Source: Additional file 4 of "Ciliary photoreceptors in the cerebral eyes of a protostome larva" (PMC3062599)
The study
The authors examine the structure of the larval eyespots of the brachiopod Terebratalia transversa, look at opsin and eye-related gene expression during development, and test whether early embryos respond to light.

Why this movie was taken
It is the lit part of a behaviour test that also has recordings before and after the side light. Untreated middle gastrula stage embryos, which are ciliated and swim, are in a round chamber 1.7 cm across on a stereo microscope. Red-filtered transmitted light is used for viewing; cold white light comes from one side, labelled LIGHT SOURCE at the left. There is no fluorescent marker and a single panel. The recording starts about 20 min after the side light was switched on. The printed clock runs from 14:51:55 to 14:53:56, with frames about 0.5 s apart (2 per second); playback is 5× real time. There is no scale bar. The authors excluded embryos within 1 mm of the chamber sides from their measurements.

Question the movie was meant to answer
How are the embryos distributed in the chamber, and how do they move, while light comes from one side?

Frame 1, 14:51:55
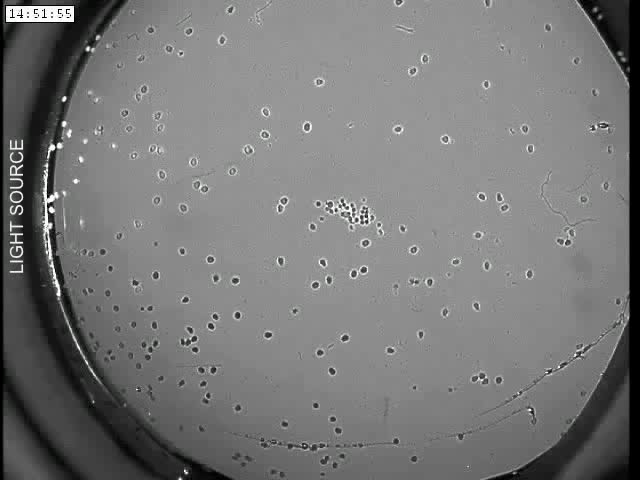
Each oval body is a whole middle-gastrula embryo, still folding its inner germ layers into place, yet already swimming on the beating cilia of its outer epithelium. In brachiopod embryos these are typically single cilia, one per cell, and their combined beat drives the embryo forward, usually with rotation about its long axis. Larval eyespots form later, so the experiment asks whether an embryo without eyes can sense light direction and steer by it. That would require a light-sensitive molecule, plausibly an opsin, linked to ciliary beating, perhaps within the same cells. Red transmitted light is presumably used for viewing because it should stimulate such a receptor weakly.

About 20 minutes into side lighting, the embryos are unevenly spread. They are denser toward the lit wall, especially its lower part, and sparser on the far side, though many remain mid-chamber. Those glowing beside the lit wall are scattering the side light, not carrying a label. A tight central clump and the embryos along strands near the lower wall may be stuck or passively gathered. The bias fits positive phototaxis, but one frame cannot show swimming direction, and water flow, wall trapping or uneven starting positions could also produce it; the unlit recordings are the needed comparison.

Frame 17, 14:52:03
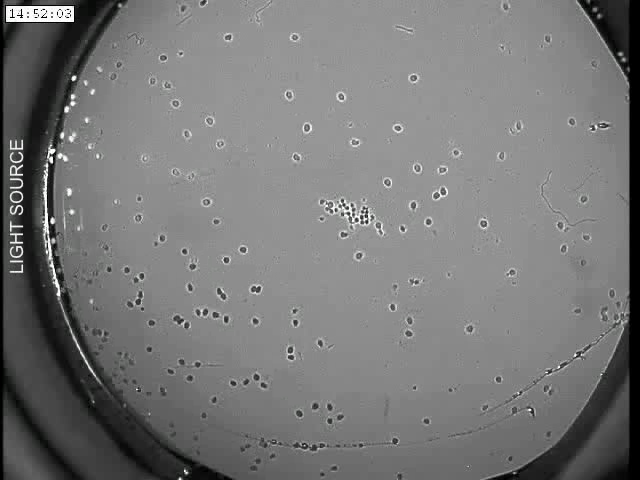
The free embryos are swimming actively rather than resting where they gathered. Within eight seconds nearly all have changed position, with neighbours taking different paths, as expected if each is driven by its own cilia. The crowd near the lit wall persists while its members shift, and the light-scattering embryos beside that wall also move, which weakens permanent wall trapping as its cause.

There is no uniform march toward the light, since many embryos swim roughly parallel to the lit wall, some down it and others up past the central clump. Yet among those crossing the middle of the chamber, about 19 head mainly toward the lamp and only about 5 away. This could be a steering bias added to curved or helical swimming, or one arm of a circulating current; the crowd need not grow if arrivals near the lamp are balanced by departures elsewhere. The central clump and much of the lower strand hold still, and two lone embryos above the clump stay at their spots, one of them circling within about a quarter of a millimetre, so they are probably stuck or tethered and say little about steering.

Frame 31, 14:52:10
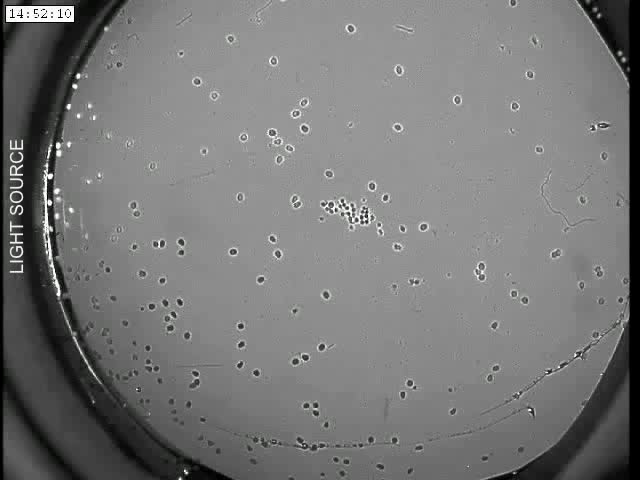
The swimming embryos travel both toward and away from the light, but the two directions are not equally shared between places. Across the middle of the chamber about 21 head mainly lampward and 6 away, whereas along the lower rim about 15 head away from the lamp and 5 toward it. Nearer the lit wall the two directions are about equal. Above the central clump, some embryos swim in from the far side while others come from the lit side, and they meet in a loose group by 14:52:10. One lampward swimmer covers roughly a sixth of the chamber width in seven seconds, about 0.4 mm/s, mostly along a smooth path that suggests sustained ciliary beating.

Opposing paths rule out a uniform drift of the water, but lampward travel through the middle with return along the rim is what a circulating current, or wall-guided swimming, would give. If light adds steering, it probably biases turning rather than fixing each heading. The lower lit side stays crowded, and the glowing embryos keep changing places along the wall. The small group at the far wall has loosened, so gathering there was brief. The clump and the two lone embryos remain put.

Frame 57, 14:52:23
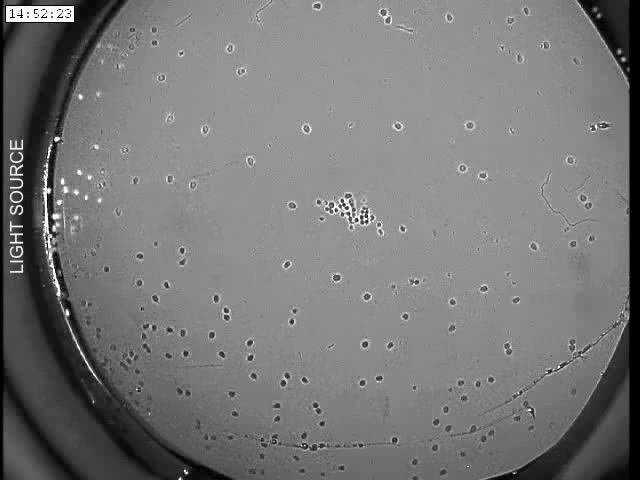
The embryos break up and reform groups within seconds, so these gatherings look more like crossing traffic than stable aggregation. The loose group above the central clump breaks up over about six seconds. Some members head toward the light, and by 14:52:23 essentially only the two stationary embryos remain there. Other swimmers come into contact and then seem to part, so the touching pairs need not be stuck together.

More free swimmers now occupy the lower middle of the chamber, including beyond the midline on the side away from the lamp. Along the lower rim about 17 swimmers head away from the lamp against 4 toward it, so this outward stream probably helps to supply that region, while across the middle lampward swimmers still outnumber outward ones by about 16 to 5. Light from one side alone does not explain such a split by region; circulation or swimming guided by the wall would. Beside the lit wall, the light-scattering embryos are now concentrated farther down, and several lie clear of the wall, which further weakens permanent trapping. This interval shows no clear net gain on the lit side. The clump stays largely fixed.

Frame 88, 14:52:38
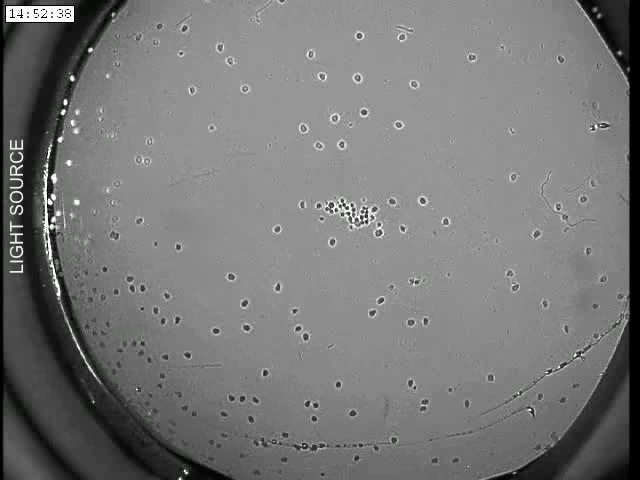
The free embryos keep redistributing without building a stronger lit-side crowd, as expected if arrivals and departures roughly balance. Swimmers have refilled the region above the central clump, while the lower middle has become somewhat sparser. The shift reported at 14:52:23 was therefore a passing fluctuation, not the start of a lasting move.

Beside the lamp, the light-scattering embryos spread upward along the wall: a tight patch at mid-wall opens out, several bunch farther up by about 14:52:31, and they then disperse again. Their ciliary beating is probably carrying them along the surface, perhaps because the wall deflects them, though a shared local current could do the same. Most of these lie roughly within the 1 mm margin the authors excluded, so they are weak evidence of phototaxis. The denser lower lit side beyond that margin is more informative, and it persists despite the exchange. The clump and the two lone embryos above it remain in place.

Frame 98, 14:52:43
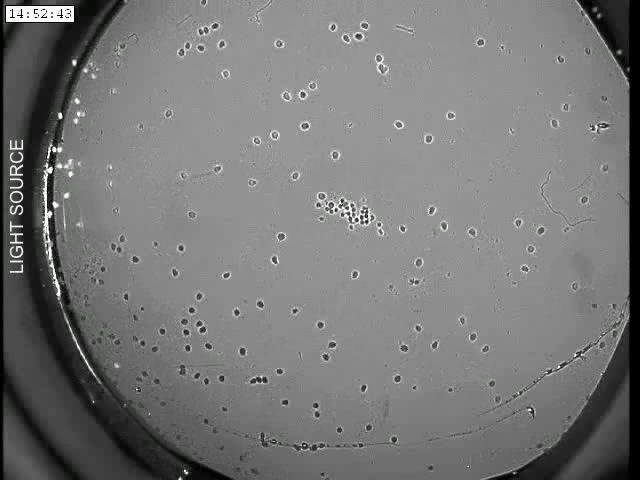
The swimmers continue to trade places in both directions, so side light is not holding every embryo beside the lamp. Several embryos just inside the lit wall swim obliquely into the chamber, moving roughly a millimetre deeper within five seconds. Over the same seconds, members of the loose group above the central clump spread toward the light, and a new group gathers in the upper lit region. If light steers these embryos, departures like these suggest that it biases turning or time spent near the lamp rather than locking their heading.

The lower lit crowd persists but reaches farther from the wall, while the chamber's lower rim has thinned. Neighbours shifting together could be sharing a circulating current, which ciliary beating itself might help drive, so this need not be steering. A few embryos at the clump's edge have swum away, whereas its core stays fixed. Only those loose outer members were free swimmers passing by.

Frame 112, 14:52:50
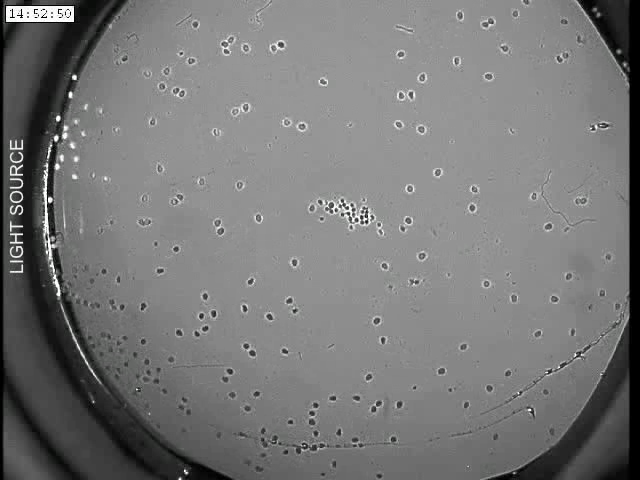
The swimmers now stream away from the lamp along the lower rim, about 16 of them outward against 1 lampward, with a mean outward drift near 0.2 mm/s. This refills the rim that had thinned at 14:52:43. Across the middle the balance is the opposite, about 12 mainly lampward against 4 away, so embryos appear to come in through the middle and go out along the edge.

The swimmers near the lamp keep individual headings even while sharing a general drift, which argues that flow alone does not carry them. In the upper lit region, three neighbours all travel toward the lower side of the chamber, yet one angles toward the light while two angle away, crossing paths at similar apparent depth. A shared current could supply the common motion, with each embryo's own cilia adding the rest. Two embryos from beside the central clump move lampward at about 0.4–0.5 mm/s, as sustained ciliary propulsion would produce.

The lower lit crowd draws closer to the wall, partly inside the excluded margin. Light could be biasing turning there, but no steering response is isolated from the circuit here. The clump's core remains fixed.

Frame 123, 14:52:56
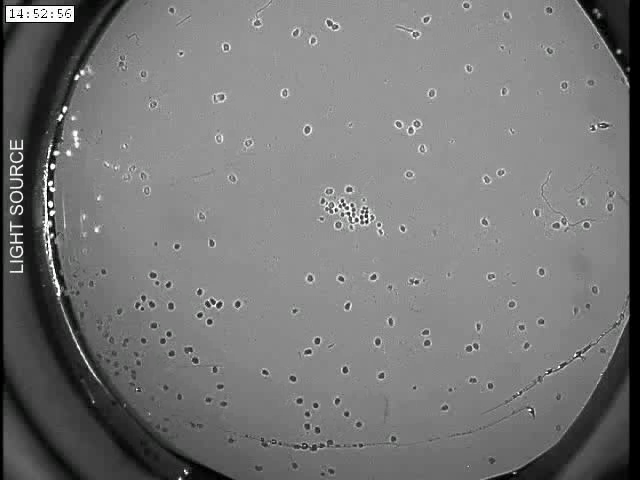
The embryos of the lit half travel mostly downward, parallel to the lit wall, rather than straight at the lamp. Level with the central clump about 13 of 21 tracked swimmers head down, and this stretch loses nearly half its embryos. The lower lit crowd they enter does not grow, however, because the rim below still sends embryos away from the lamp, about 12 against 1. The movement is therefore passage through the lower lit side rather than accumulation there. The crowd reaches well past the excluded 1 mm margin, so wall trapping alone does not explain it.

Headings differ by region. Across the middle about 14 swimmers go mainly lampward and 3 away, and an embryo in the upper lit area swims obliquely lampward at roughly 0.6 mm/s. Down along the lit side, outward along the rim and lampward through the middle is the order expected of a slow circulation, or of swimming guided by the wall; steering by light alone would more simply predict similar headings throughout, unless it acts only weakly on turning.

Two swimmers skirt the clump's upper edge on their way lampward, close to embryos that stay fixed, so its slight enlargement probably reflects passing traffic rather than recruitment.

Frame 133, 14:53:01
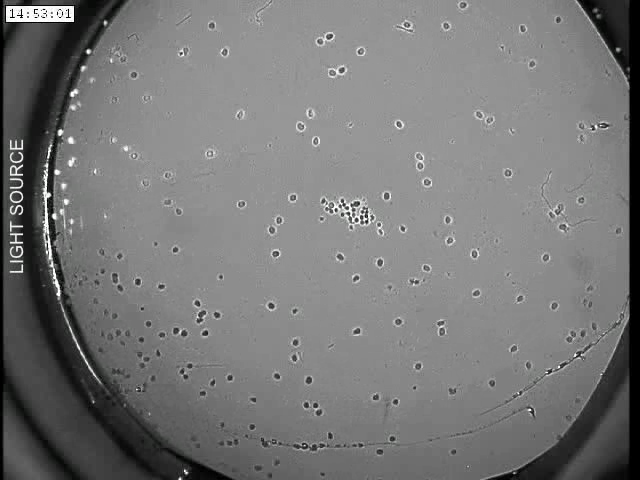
The embryos beside the lit wall are now parting in both directions along it, so the downward movement described at 14:52:56 applied to only some of them. Light-scattering embryos spread up the wall, reaching roughly half a millimetre higher than at 14:52:56 though no farther than earlier in the recording, and a few lie clear of it. Just inside, several embryos still head down toward the lower crowd at about 0.5 mm/s while neighbours drift deeper into the chamber. Swimmers arriving at the wall and deflecting either way could produce this split, as could a slow circulation dividing there; steering by light does not by itself predict it.

Two swimmers that skirted the central clump continue lampward, one at about 0.5 mm/s and the other at about 0.3 mm/s, leaving the clump's core unchanged and confirming they were only passing. Their widening gap suggests different propulsion or depth. Along the lower rim about 12 swimmers leave the lamp side and none clearly head toward it, while across the middle about 15 go lampward and 7 away. The lower lit crowd persists without clear net gain, so exchange still seems roughly balanced.

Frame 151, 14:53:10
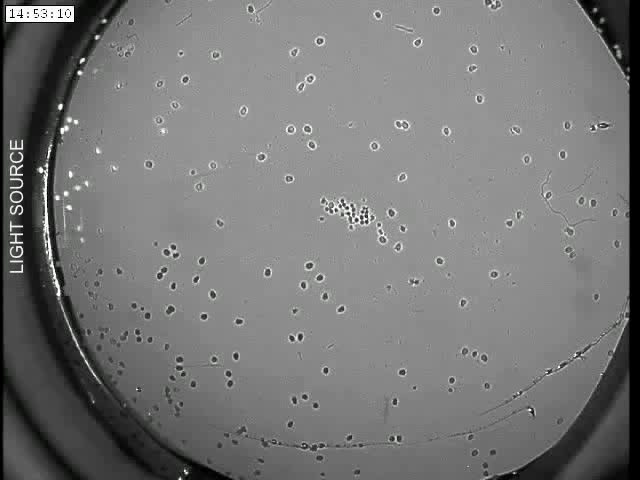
The swimmers cross the middle of the chamber mainly toward the lamp, about 16 against 4 away, while those already on the lit side tend to turn down it. Several come from beyond the central clump and cover three millimetres or more, so lampward swimming is sustained rather than momentary. In the lit half they then take mixed headings, about 24 mainly lampward, 20 down, 15 away and 9 up.

Several that lay between the wall and the clump move down or down and lampward, mostly at 0.3–0.5 mm/s, and become a loose group above the lower crowd, well beyond the excluded margin. Meanwhile others enter the upper lit region from the chamber's upper part, angling down and lampward. This repeats the pattern of 14:52:56, so the route may be a lasting one: a slow circulation added to ciliary swimming is the simplest guess, although light-biased turning could strengthen the lampward arm. The lower crowd itself does not grow.

Near the wall, light-scattering embryos keep changing places, and a few venture inward, so the split at 14:53:01 did not empty the lit wall. Below the clump, about four swimmers bunch tightly and separate within about three seconds, as expected of crossing paths rather than adhesion. The clump's core stays fixed.

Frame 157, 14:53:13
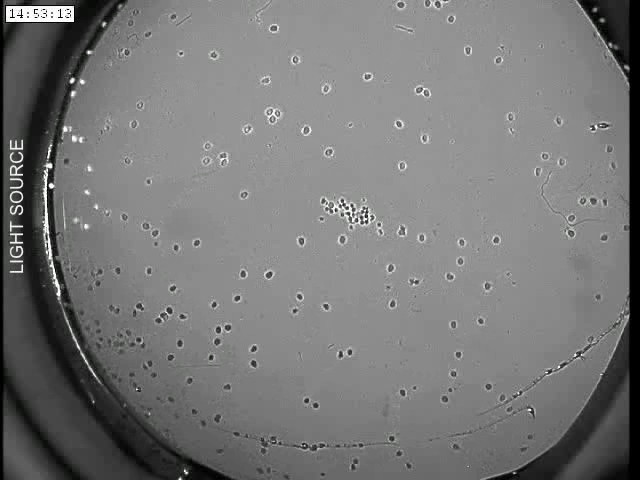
The embryos in the lit half are mixing rather than moving as one stream. The loose group above the lower crowd, formed at 14:53:10, disperses: one member swims lampward and back up the chamber, another heads up and away from the lamp, and others go lower. So that gathering was brief, even though more embryos in the lit half still travel down than up.

The member swimming back up converges with an embryo descending lampward at about 0.6 mm/s. A single shared current cannot explain such opposed paths at close range, unless depths differ, so each embryo's own ciliary drive probably contributes. Higher up, one embryo swimming lampward, one descending parallel to the wall and one coming from the lamp side meet in another loose group. Across the middle as a whole, about 11 swimmers head mainly lampward and 3 away.

A light-scattering embryo swims inward from the wall and loses its glow, confirming that brightness marks location, not cell state. The lower crowd persists without clear net gain. The lampward preference among crossing swimmers fits biased turning, but a slow circulation would give the same in this part of the chamber.

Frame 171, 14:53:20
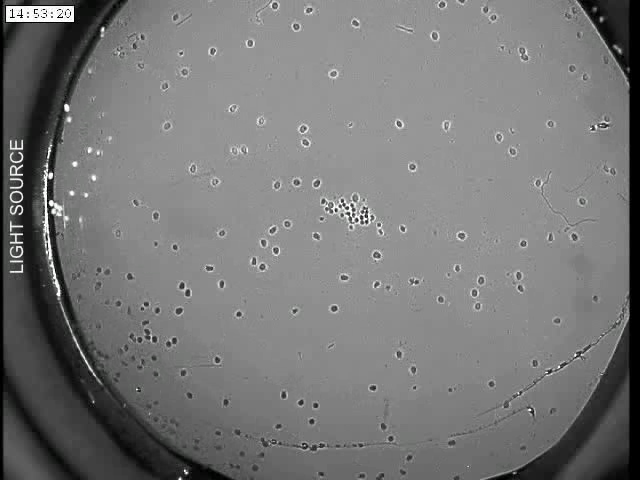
The swimming embryos are moving in opposite directions within neighbouring parts of the lit half, so exchange still dominates over collection at the lamp. About seven gather between the lit wall and the central clump at 14:53:17 and largely separate within two seconds. From this group, a pair appears to descend side by side at roughly 0.4–0.5 mm/s, while embryos closer to the clump move up the chamber and form a loose arc beside it. Such counter-traffic does not exclude the slow downward drift suspected at 14:53:10, because an embryo swimming at about 0.4 mm/s can easily outrun a weak current; it shows that ciliary propulsion, not flow, sets most individual paths. Across the middle about 15 swimmers go mainly lampward and 5 away, and along the lower rim about 10 leave and 1 approaches.

Near the lamp, one light-scattering embryo swims inward about a millimetre and loses its glow, while about four others bunch against the wall by 14:53:20. That bunch lies inside the excluded margin and may reflect only wall contact. The lower lit crowd and the clump's core persist, without evidence of net recruitment toward the light.

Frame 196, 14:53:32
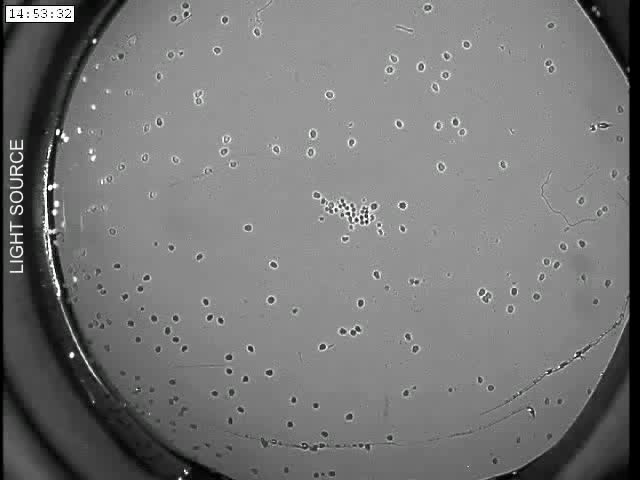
The embryos cross the middle of the chamber mainly toward the lamp, about 20 against 9 away, yet the lower rim again sends about 15 outward against 3 inward, so the lit side does not fill up. Lampward swimmers include several that travel three to five millimetres at roughly 0.4–0.5 mm/s, and two or three neighbours in the upper lit region that swim almost straight at the lamp and begin to scatter its light as they near the wall. That is too many to dismiss as a few stray paths and fits steering toward light, although the lampward arm of a circulation would add to it.

The loose arc beside the central clump dissolves within about four seconds. By 14:53:32 fewer swimmers remain level with the clump between it and the lit wall, and more lie in a band above that level. Gatherings are again brief, as expected of independent ciliary swimmers. The lower lit crowd still extends well beyond the excluded margin.

The tight wall bunch opens into a line by 14:53:24 and then spreads upward, so contact there did not hold those embryos. The clump's core stays fixed.

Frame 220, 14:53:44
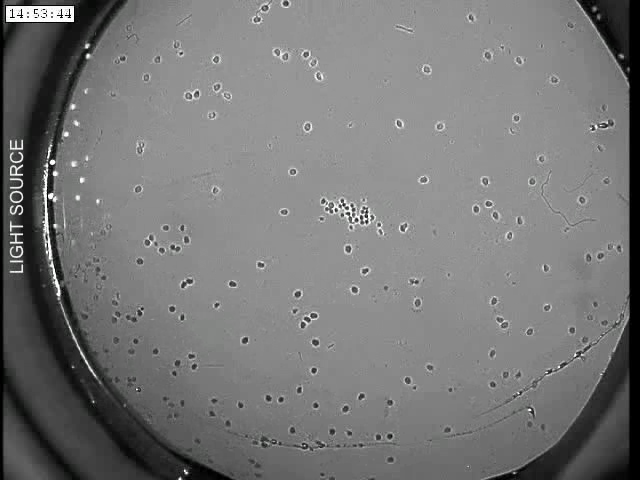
The embryos refill the mid-level of the lit half, so the thinning there at 14:53:32 was another passing fluctuation. At the same time the far side of the chamber becomes more crowded, from about 23 swimmers to about 35, and across the middle lampward swimmers barely outnumber outward ones, about 15 to 13. Movement toward the lamp is thus not constant, and a steering bias, if present, acts on average rather than at every moment.

Between the lit wall and the central clump, about half a dozen swimmers draw together by 14:53:40 and bunch more tightly at 14:53:42. By 14:53:44, about eight form a loose, flattened ring roughly 1.1 mm long around the site of a small fixed body. The bunch loosens within two seconds, which suggests converging paths, perhaps with brief flow interactions between beating ciliary coats, rather than adhesion. It lies well beyond the excluded margin, so wall contact cannot explain it.

The lower lit crowd thins away from the wall, while many embryos remain close to it. The light-scattering embryos bunch at the wall around 14:53:36–14:53:38, then spread up and inward to about a millimetre, so arrival there is again followed by departure. The clump's core stays fixed.

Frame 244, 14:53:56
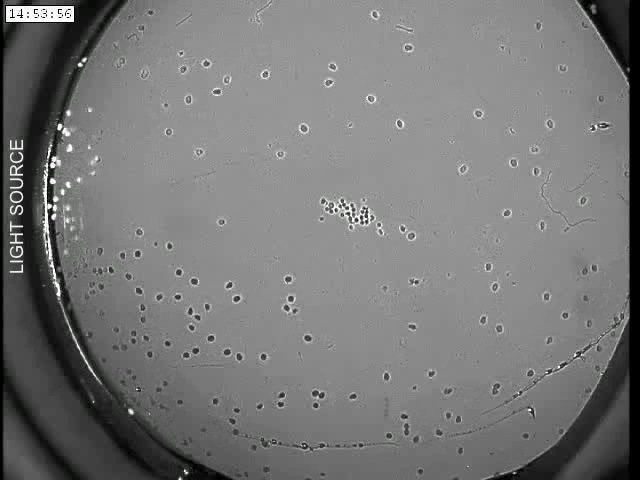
The embryos empty the mid-level of the lit half again, so the refilling at 14:53:44 was also brief. The loose ring breaks into a smaller bunch by 14:53:48. Its members then mix into a broad lower lit crowd that reaches several millimetres from the wall, too far for wall contact to explain.

Beside the lamp, the light-scattering embryos become clearly more numerous, rising by about half, to the highest number so far. Several swimmers in the upper lit region angle lampward at roughly 0.5 mm/s between 14:53:48 and 14:53:52, and probably supply part of this gain. It fits light-biased turning or longer residence near the lamp, but most of these embryos lie close to or inside the excluded margin, and ten seconds cannot separate a response from another fluctuation.

As the recording ends, the swimmers remain denser on the lit side despite constant exchange, and the clump's core stays fixed. A modest steering bias in these eyeless embryos is plausible, added to a circuit that runs lampward through the middle, down the lit side and outward along the lower rim. Comparison with embryos under the same conditions without side light is needed to separate the two.

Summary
Each middle-gastrula embryo swims on cilia, known in brachiopod embryos to be typically one per epithelial cell. It has no larval eyespots yet, so any steering by light would need a photoreceptor coupled to ciliary beating; the movie shows neither. An opsin is the likely candidate: the one found in the larval eyes of this species, first classed as a ciliary opsin, is now placed among the xenopsins (PMC7529461). After about 20 minutes of side light, the embryos were already denser on the lit side at 14:51:55, especially its lower part, and stayed so: beyond the 1 mm margin about 60% lay in the lit half throughout. Free embryos typically swam at about 0.4 mm/s in all directions, but with regional order. Averaged over two minutes they moved lampward through the middle, down the lit side, outward along the lower rim and up the far side, at about 0.1–0.2 mm/s. Loose groups formed and dissolved within seconds (14:52:10–14:52:23, 14:53:40–14:53:48), and embryos also left the lit wall (14:52:43, 14:53:20), so crowding there is not permanent trapping. Arrivals and departures roughly balanced, with a late gain beside the lamp. The clump's core stayed fixed.

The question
Largely answered when the later recording without side light (clock 15:17–15:19) is included. There, by the same measure, about 48% of embryos lay in the lamp-side half, against about 60% in the light, so the excess goes with the light. It extends beyond the excluded margin, so wall contact does not explain it. Swimming speed was alike, about 0.4 mm/s in both. The circuit was also present in both, turning the same way at about 0.1 mm/s, so circulation alone does not explain the lit-side excess. In the light, swimmers crossing the middle went mainly lampward about three times as often as away, against about 1.5 times without side light, and their mean lampward drift was about 0.11 mm/s against 0.03. This supports positive phototaxis as a modest bias on individual headings, not a collective march; in some intervals it nearly vanished (14:53:32–14:53:44). It is not proof: this is one chamber with one lamp position, the accumulation was not recorded, and the recording offered as the before-light control is identical, clock included, to the after-light one, so starting positions remain unknown.

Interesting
1. The circuit persists without the side light, so light probably does not drive it. The cause may be a slow current, made perhaps by the embryos' own cilia, or a shared handedness in swimming along the wall. The pattern is clear, the cause a guess. In the light it may sweep arriving embryos into the lower lit side, where the crowd lies; the lower-half excess is weaker without side light. Passive beads at several depths, and moving the lamp, would test this.

2. Swimmers bunch and part within seconds (14:53:40–14:53:48). Flows from their ciliary coats might briefly draw neighbours together, or paths may simply cross. The gatherings are clear, interaction is a guess. Tracking in three dimensions and comparing encounters with randomised paths or different densities would test it.

3. Many bodies in the fixed clump look smaller than the swimmers and keep almost the same arrangement 25 minutes later, so they are probably unfertilised or arrested eggs, or debris. Of the two lone, full-sized embryos above it, one circles within about a quarter of a millimetre, and an embryo is still at that spot in the later recording; the other, nearly still here, has gone from its place. They may be tethered yet still beating cilia, one later breaking free. Confidence is low to moderate. Higher magnification, viability staining and gentle dislodging would test this.

